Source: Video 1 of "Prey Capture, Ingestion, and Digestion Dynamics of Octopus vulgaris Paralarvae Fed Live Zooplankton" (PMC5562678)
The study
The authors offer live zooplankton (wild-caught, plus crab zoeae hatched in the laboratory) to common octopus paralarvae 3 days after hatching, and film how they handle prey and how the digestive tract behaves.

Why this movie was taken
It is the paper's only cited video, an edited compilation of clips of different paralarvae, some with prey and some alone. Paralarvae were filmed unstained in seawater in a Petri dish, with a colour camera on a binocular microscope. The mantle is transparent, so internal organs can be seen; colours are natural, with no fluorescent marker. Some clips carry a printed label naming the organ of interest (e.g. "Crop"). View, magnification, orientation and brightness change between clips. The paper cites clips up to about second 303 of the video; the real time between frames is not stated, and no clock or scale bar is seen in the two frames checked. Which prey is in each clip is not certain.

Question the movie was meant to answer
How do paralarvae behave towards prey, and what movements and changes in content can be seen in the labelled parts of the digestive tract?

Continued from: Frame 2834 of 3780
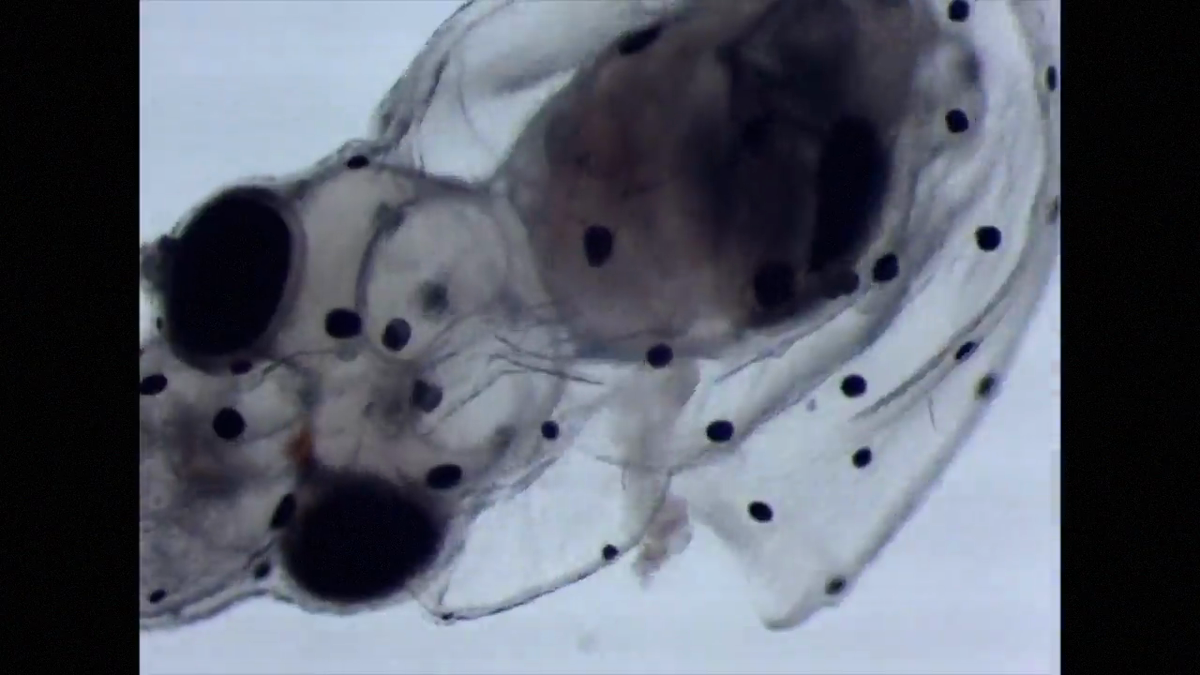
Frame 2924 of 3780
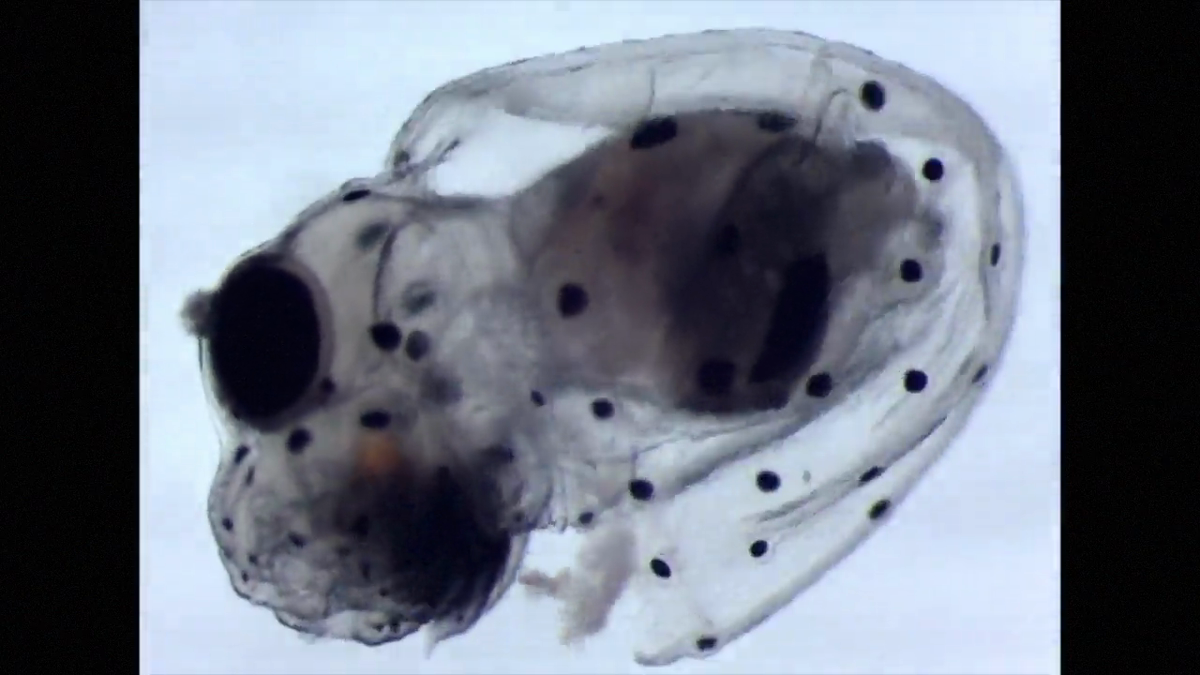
The paralarva squeezes its mantle hard, then refills it, and its faeces end up mostly outside the body. The mantle first stands open, then draws in around the viscera until it is narrow and pointed: the clear space behind the head nearly closes and the ventral margin comes up to the head. It then reopens wide. Circular mantle muscle probably drives the squeeze, with elastic recoil and radial muscle helping the refill, so this looks like a strong ventilatory or jet stroke.

The pale strand seen beside the ventral viscera is no longer clear inside the cavity, and a ragged, branched mass lies in the gap between mantle margin and head. This supports exit through the mantle opening, probably helped by expelled water, but the mass still touches the margin, so detachment is unproven.

The ink sac rounds as the mantle closes and narrows as it reopens, so compression may contribute as well as tilt. By the end the head and arms have turned or tucked ventrally, bringing the far eye behind the arm crown. I see no gut contraction.

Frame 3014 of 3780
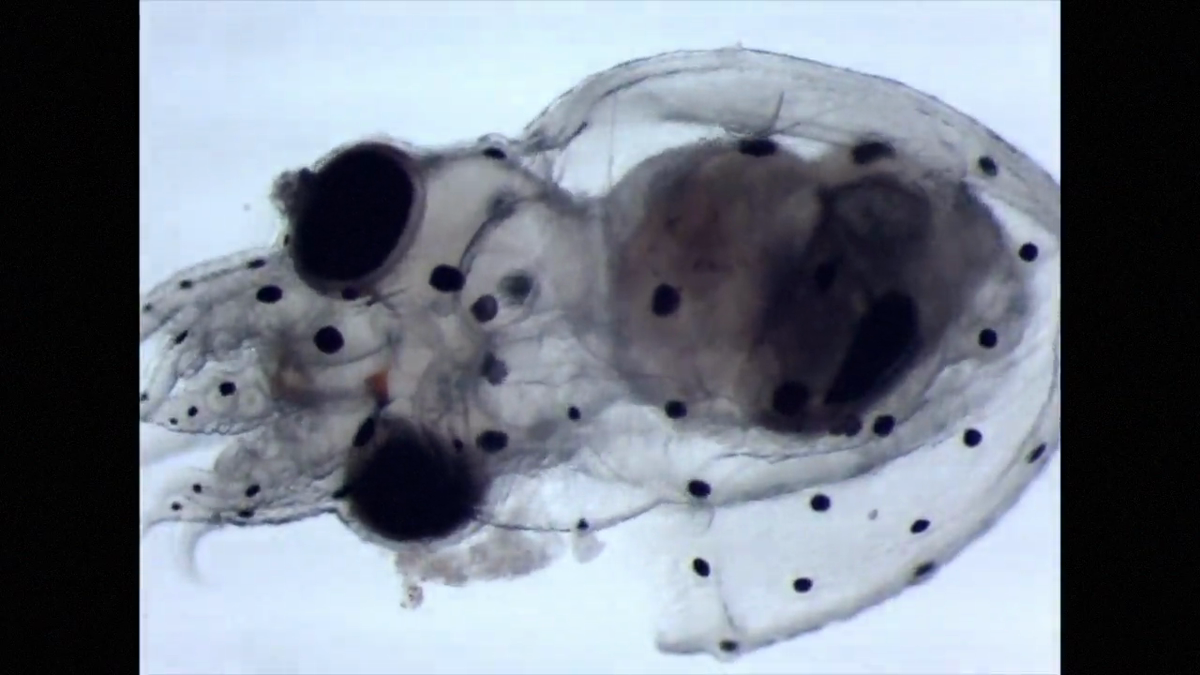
The paralarva untucks its head and arms, and its faeces end up clear of the mantle margin. The arm crown unfolds from a compact, curled mass until the short arms point forward with tips free, and the far eye emerges beside it. Octopus arms and neck have no skeleton, so muscle working against incompressible tissue probably drives this return towards a swimming or searching posture.

The ragged faecal mass lies against the mantle edge at first, then shifts headward along the thin-edged tissue below the head, probably the funnel, to beneath the far eye, leaving a small clump behind. This settles its exit from the mantle cavity, though it may still cling to the head by mucus. Most of the shift is over by about frame 2983, as the mantle margin swings away. Only then does the mantle squeeze again, its rear tip drawn to a point and the ink sac briefly rounder, so that stroke can have added little more than the last nudge; the straightening head and opening mantle are likelier causes.

The orange spot near the arm bases becomes smaller and redder, perhaps a closing chromatophore, though focus changes too. I see no gut contraction.

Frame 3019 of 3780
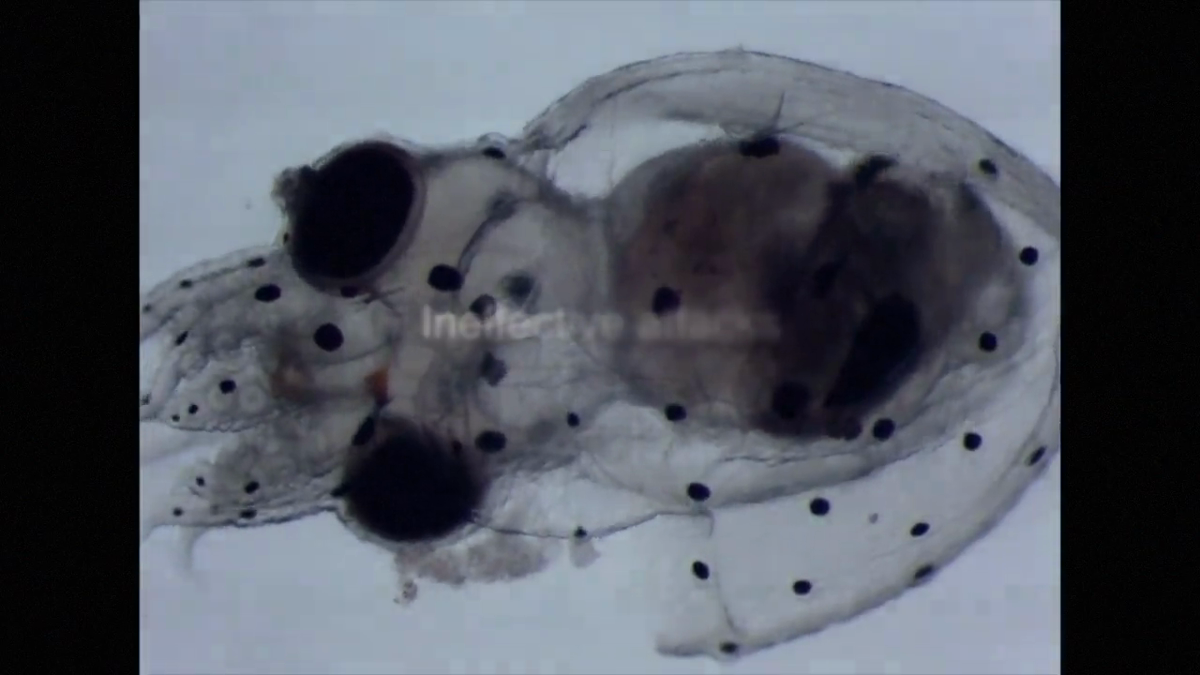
The paralarva rests in its untucked posture, showing no new stroke, gut contraction or further waste. The faecal mass stays just outside the body beneath the far eye, with the small clump still behind it, which fits mucus holding the residue to the skin, although so short an interval cannot show whether it is stuck. The viscera darken only because the clip is fading out. A chromatophore over the rear dorsal viscera looks more ragged, perhaps from a slight tug by its radial muscles, but this change is too small to interpret.

The incoming title, "Ineffective attacks", turns from digestion to failed prey capture, though no attack is visible yet. The equipment is on display here: large eyes for aiming, and short arms on which ring-like suckers can be made out. With so few suckers to grip with, hatchlings probably have little margin for a misjudged strike.

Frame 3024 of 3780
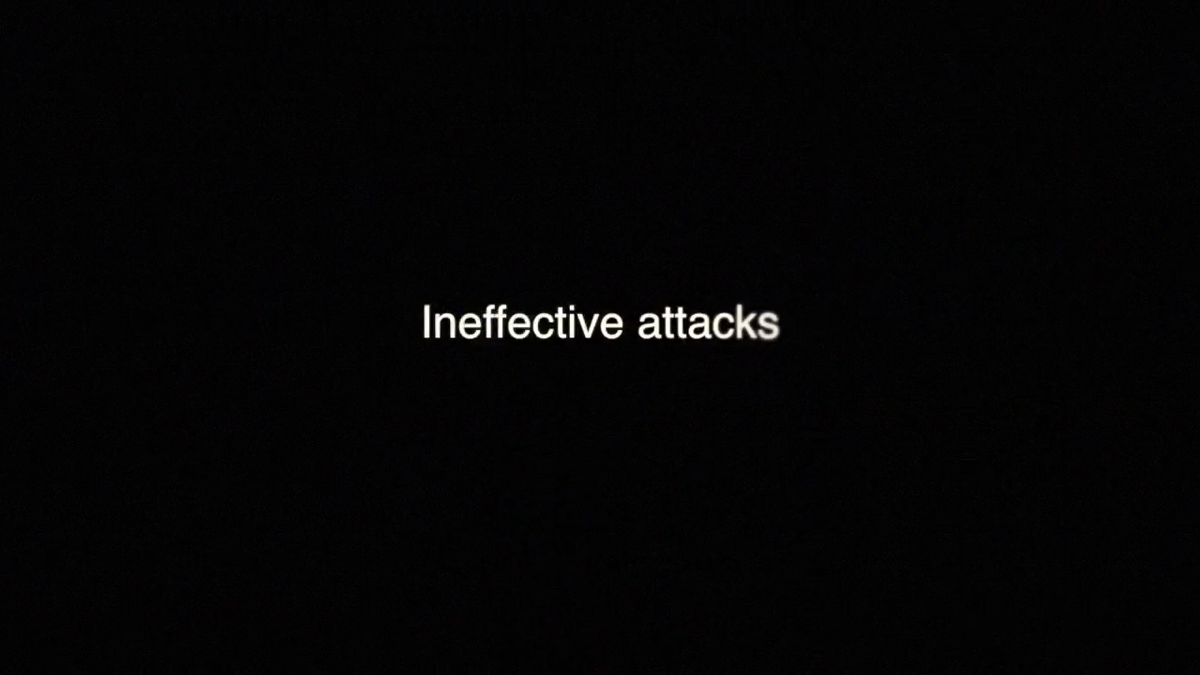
No paralarva is in view now: the defaecation clip has faded out behind the title "Ineffective attacks", so this interval adds nothing on gut movement. It also leaves open whether the faecal mass ever came free of the head, as it was still beside the far eye when last seen.

The next section concerns the step before digestion. In cephalopod hatchlings generally, an attack runs from fixing the prey with the eyes, through turning and positioning, to a jet-driven lunge and a grip with the suckers. It can fail at any of these steps: the animal may misjudge distance, the prey may dart away, or the arms may touch it without holding on. The coming clips may show which applies, by whether the arms make contact and whether the prey then escapes. The title alone does not say what made these attacks ineffective.

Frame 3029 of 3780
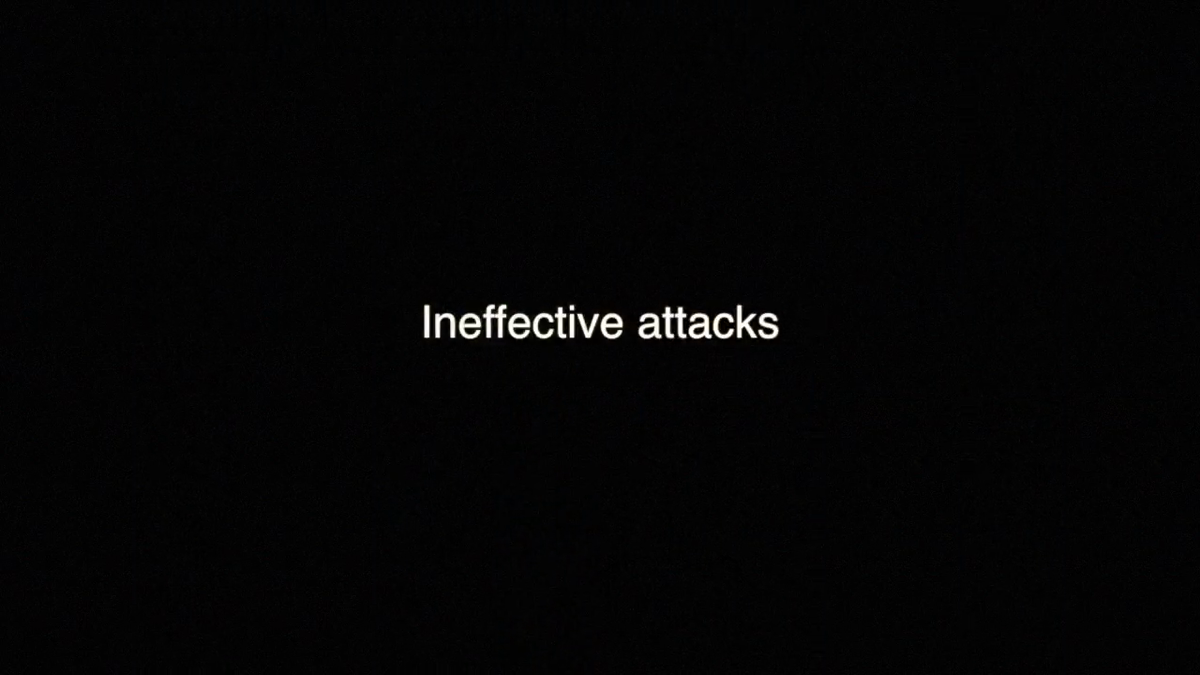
No paralarva or prey is in view over this interval, only the completed title "Ineffective attacks", so nothing new can be said about behaviour or the gut. The pause is an editing break and tells us nothing about how long a paralarva waits between digesting one meal and hunting again.

One caution applies to the clips that follow: because the compilation joins different animals, a failed attack cannot be assumed to come from the paralarva just seen defaecating, nor blamed on how full its crop was. If the crop is visible in an attacking animal, its contents would give a rough clue to recent feeding, since a full crop might reduce the drive to hold prey while an empty one would point instead to poor aim, weak grip or prey escape. That link is a guess until an attack is seen.

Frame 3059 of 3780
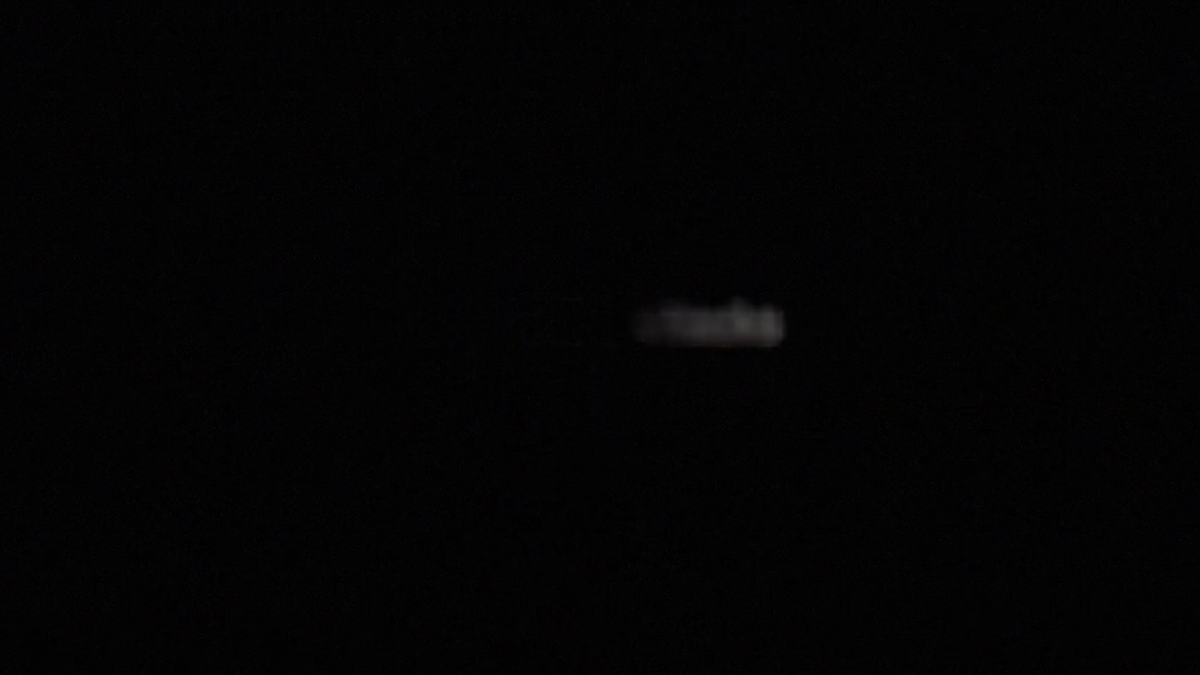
No paralarva or prey appears in this interval: the title "Ineffective attacks" dissolves into darkness before the next clip begins, and the dim, blurred patch that remains is the last of its lettering, not an animal. Behaviour and gut activity therefore stay exactly as the earlier notes left them, with no attack yet seen.

When the clip opens, the prey's response will matter as much as the hunter's. In planktonic crustaceans such as copepods, hair-like sensors detect the water disturbance made by an approaching predator and trigger very fast escape jumps, while crab zoeae generally escape less quickly and rely partly on their spines. A paralarva that jets forward pushes water ahead of it, so its own lunge could warn the prey. If prey leaves before the arms touch it, early detection would be a likely cause; if it leaves after contact, weak sucker grip or active rejection becomes more likely.

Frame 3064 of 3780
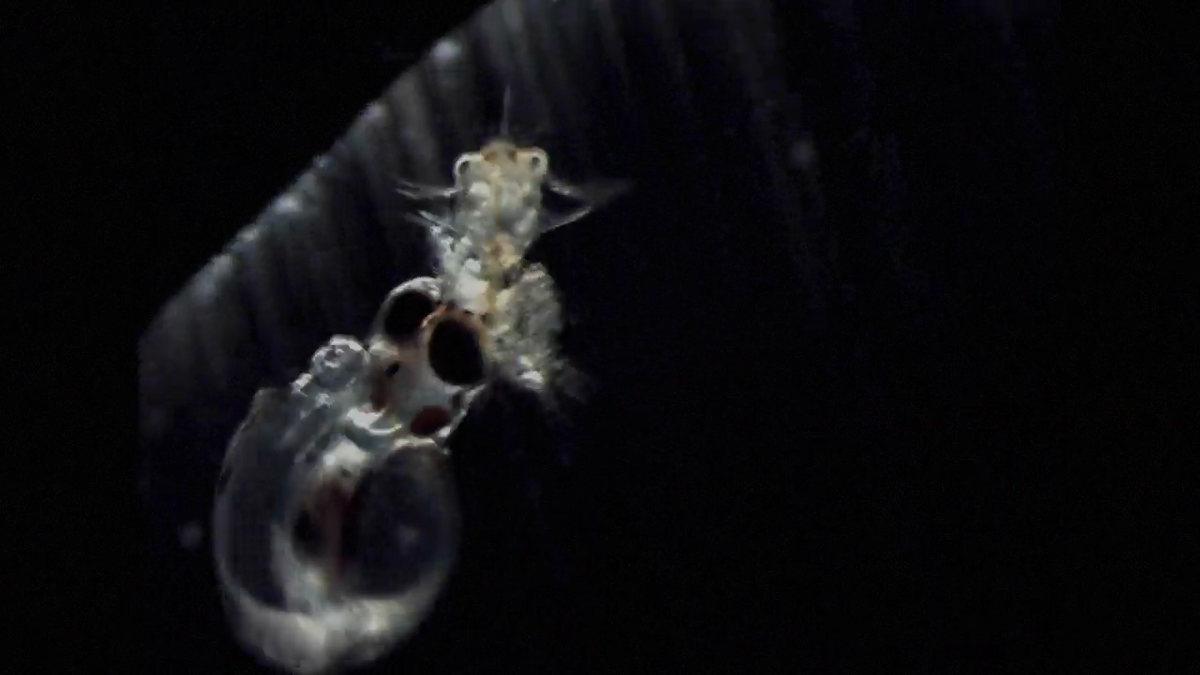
The clip opens with a paralarva already at, or very near, its prey, so this "ineffective attack" probably reaches the contact stage rather than failing at the approach. A crustacean lies beyond the octopus's two large dark eyes. Its own paired eyes and spread antennae point away, so its rear end is toward the arm crown. This is probably a decapod larva, though the exact kind is unclear. Translucent tissue on both sides of its rear could be the octopus's arms or the prey's limbs, so a grip is not certain, and overlap at different depths could mimic contact.

The prey's body is roughly as long as the octopus's mantle, so a hatchling's few suckers may struggle to hold it; that is a guess. The mantle stands rounded around clear spaces, probably water-filled and able to power a jet. Large reddish-brown patches on the head are probably expanded chromatophores. The attack, any escape and crop filling cannot yet be judged.

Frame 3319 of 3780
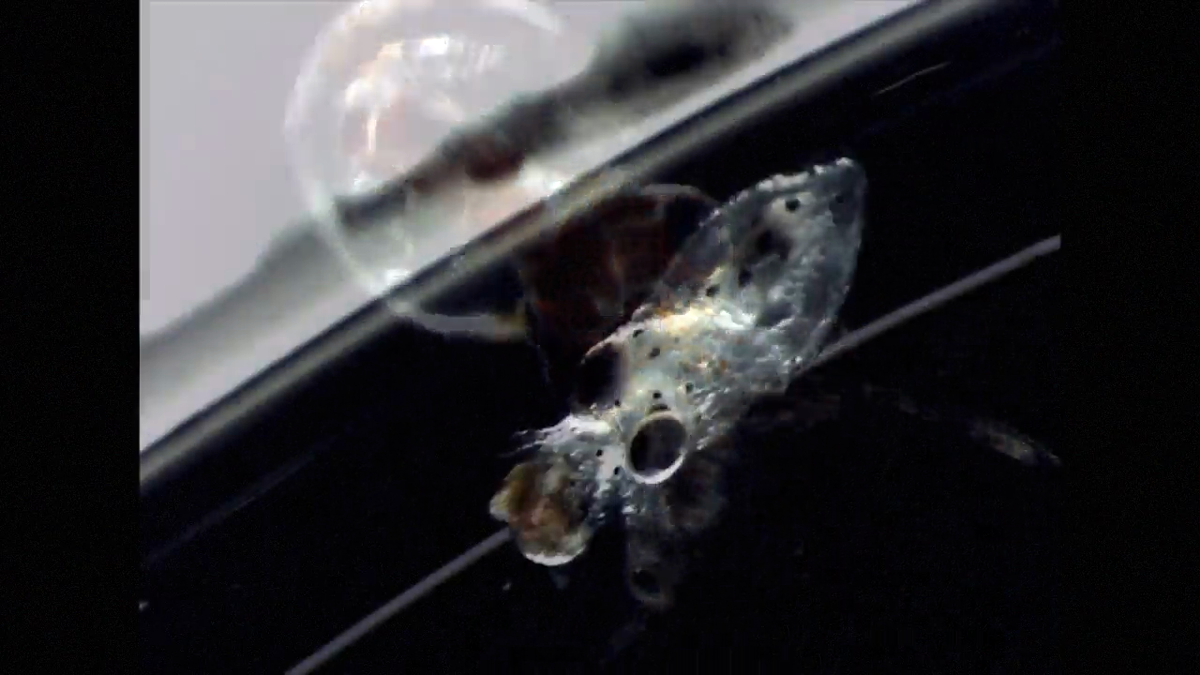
The paralarvae have caught these prey, so the "ineffective attacks" probably fail at holding, subduing or eating rather than at the strike. In the first clip, captioned *Carcinus maenas* zoea, octopus and crab larva shift and turn together while dotted arms stay around the prey's rear, and the grip survives a sudden lurch with a blurred mantle, probably a jet stroke. This supports the grip I could not confirm earlier. The feathery limbs beside the arms keep sweeping to new positions while the octopus's head is fairly steady, so the larva is probably still kicking and not paralysed, though tugging arms could move them too. Its front stays beyond the arms, and a rear hold may give the beak poor access, though that is a guess.

A second paralarva holds a longer prey, captioned Crangonidae (a shrimp family), crosswise by its middle; the head and a slender, probably abdominal, end project on opposite sides. Here the chromatophores on head and viscera are stretched into adjoining plates by their radial muscles, perhaps through arousal, and hide the crop. The pair rotates without visible release.

A third clip dissolves in: its chromatophores are small dots, and its arms meet a rounded brownish object, probably prey. I see no escape or feeding outcome.

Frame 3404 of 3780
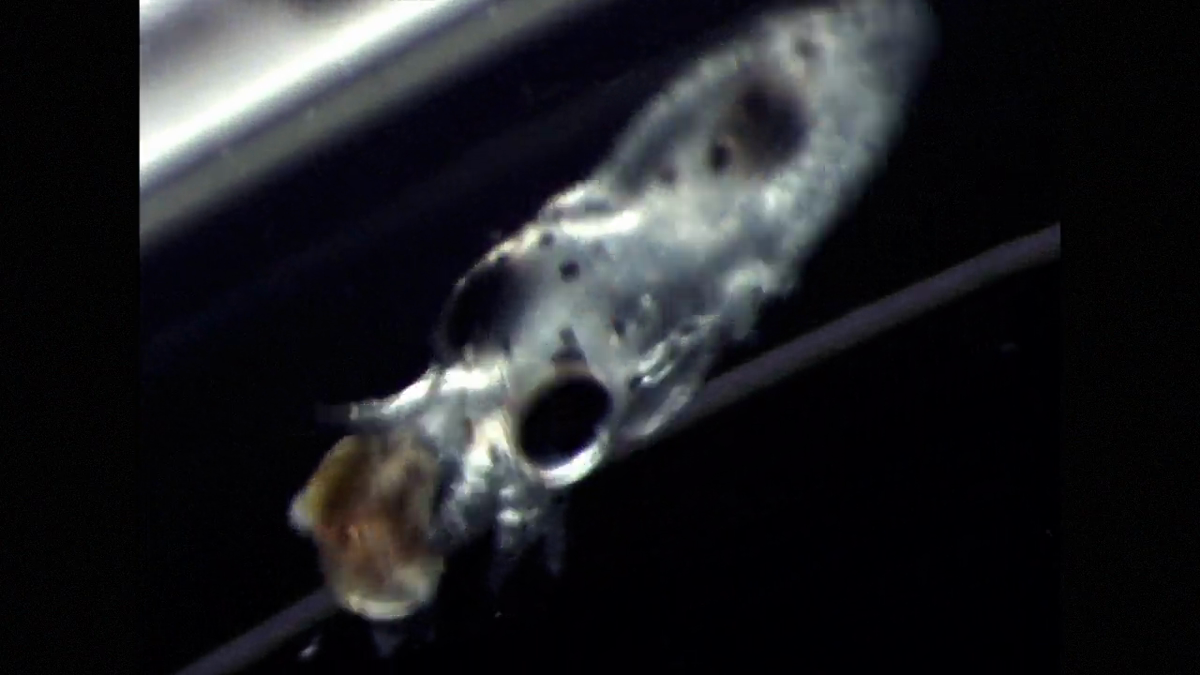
The paralarva keeps its hold on a hard-bodied prey, which the caption "Gastropod" identifies, confirming that the rounded brownish object was prey. The snail stays against the arm crown as the pair shifts slightly, so at least some suckers are probably attached. One or two arms lie along its side, while others hang free below the near eye. Its outline stays compact, with no visible opening or loss of flesh. A gastropod can withdraw into its shell, leaving beak and saliva little access. Adult octopuses can drill shells, but a hatchling probably cannot do so readily, which could explain why this attack is ineffective.

The mantle looks narrower and closer to the viscera at the end, when allowance is made for the closer view, probably an exhalation stroke, though softer focus blurs its edge. The chromatophores remain contracted dots, unlike the plates of the shrimp-holding animal. I see no release, and no material entering the gut.

